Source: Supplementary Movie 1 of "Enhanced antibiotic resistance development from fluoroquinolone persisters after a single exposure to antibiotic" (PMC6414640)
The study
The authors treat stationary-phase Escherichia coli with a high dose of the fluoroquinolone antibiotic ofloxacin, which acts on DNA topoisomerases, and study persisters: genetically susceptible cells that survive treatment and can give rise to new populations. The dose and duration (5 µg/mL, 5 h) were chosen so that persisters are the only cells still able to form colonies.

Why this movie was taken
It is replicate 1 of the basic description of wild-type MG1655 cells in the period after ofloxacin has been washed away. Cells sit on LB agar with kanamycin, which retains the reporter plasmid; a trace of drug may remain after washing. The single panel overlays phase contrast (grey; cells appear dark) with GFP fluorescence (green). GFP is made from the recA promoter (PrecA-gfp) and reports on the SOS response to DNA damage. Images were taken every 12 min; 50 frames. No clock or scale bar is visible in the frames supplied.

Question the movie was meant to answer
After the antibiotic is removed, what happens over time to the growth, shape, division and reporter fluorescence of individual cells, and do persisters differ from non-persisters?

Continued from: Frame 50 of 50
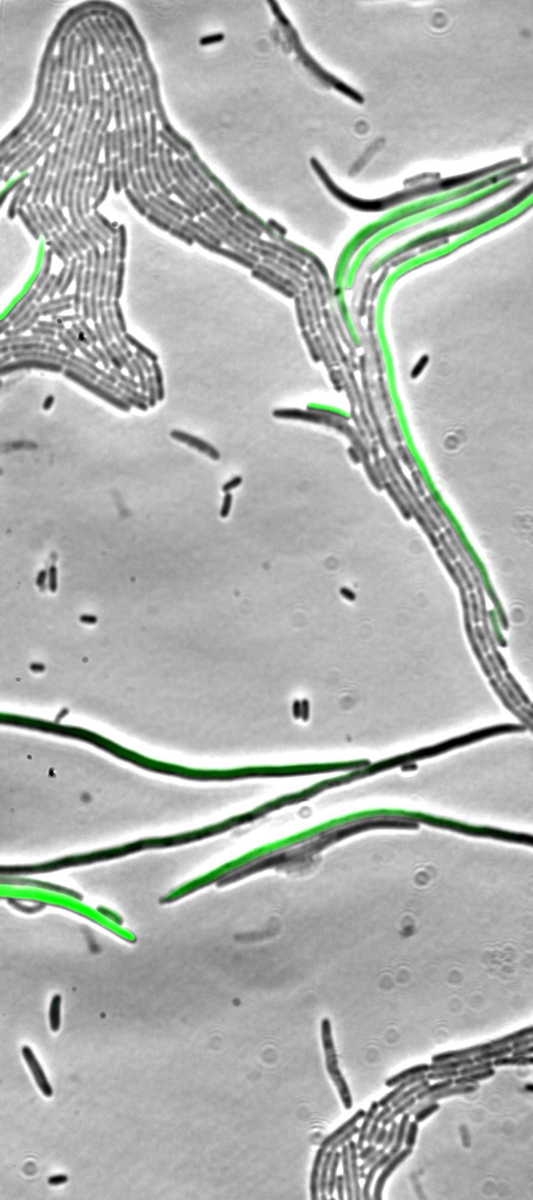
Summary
Ofloxacin leaves topoisomerases trapped on DNA, and from other work resumed metabolism turns some of these complexes into breaks. RecA filaments then inactivate LexA, raising PrecA-gfp and the division inhibitor SulA. At release the cells are short and almost all GFP-dark. By about 1.4 h many elongate, and by 2.8 h most growing cells are inducing SOS and becoming undivided filaments. From about 2.6 to 5 h many cells and filaments, bright and dark, burst, become ghosts or leak GFP, while numerous short cells stay inert. Survivors keep elongating. A lineage whose visible end is GFP-dark from the start divides by 6.2 h. At 7.2 h an upper-left filament cuts off a first short cell while still bright; by 8 h these filaments lose GFP as they grow and divide again, by 8.6 h they have septated at many sites, and by 9.6 h they form a microcolony of short, nearly dark cells. Repair, LexA recovery and SulA loss probably permit this. Other filaments stall, stay bright or die, one as late as the last interval.

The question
Partly answered. Frames 8–26 show growth without clear division, rising PrecA-gfp and lysis; future recovering cells share this filamentous, SOS-induced state with cells that die. The visible difference comes late: the upper-left filaments keep growing, begin dividing at frame 37, then lose reporter and divide repeatedly (frames 38–50), whereas the longest filament stalls and others permeabilise (frames 43 and 50). Early length or brightness therefore does not reveal fate here. With one or two traceable recovering filaments, a display that saturates in the brightest cells and unresolved cells at the end, the movie cannot show whether subtler early differences exist. In the companion movie of untreated cells division starts at about 1.2 h and strong SOS filaments are absent, so the long undivided phase follows drug treatment. Undivided filaments at 9.8 h cannot safely be called non-persisters, and DNA repair is not imaged.

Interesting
First, the earliest daughters cut from filament ends stop growing. Two from the upper-left filaments keep a constant length and stay bright while their dividing siblings go dark, and four from the bottom lineage arrest, one with faint GFP (frames 37–50). This fits GFP loss by growth dilution, and the ends may have received damaged or missing chromosomes. I am confident of the arrest, not the cause; labelled nucleoids and FtsZ with an unstable reporter would test it.

Second, GFP vanishes from a long filament between 8.2 and 8.4 h, and from a bundle strand in the last interval. That strand looked fragmented at 8.2 and 8.6 h but continuous between, so its cytoplasm probably shrank reversibly before it failed. Envelope failure is likely, its cause unknown; delayed DNA damage or SOS-induced cryptic-prophage or toxin genes are guesses. Propidium iodide, a membrane-potential dye and deletion strains could distinguish them.

Third, the bottom lineage expands with little PrecA-gfp (frames 32–50). It may have had brief SOS off-field, avoided strong induction, or lost reporter function. I am sure its visible end is dark, not why. A wider field, a chromosomal second SOS reporter and an ofloxacin retest of its descendants would help.

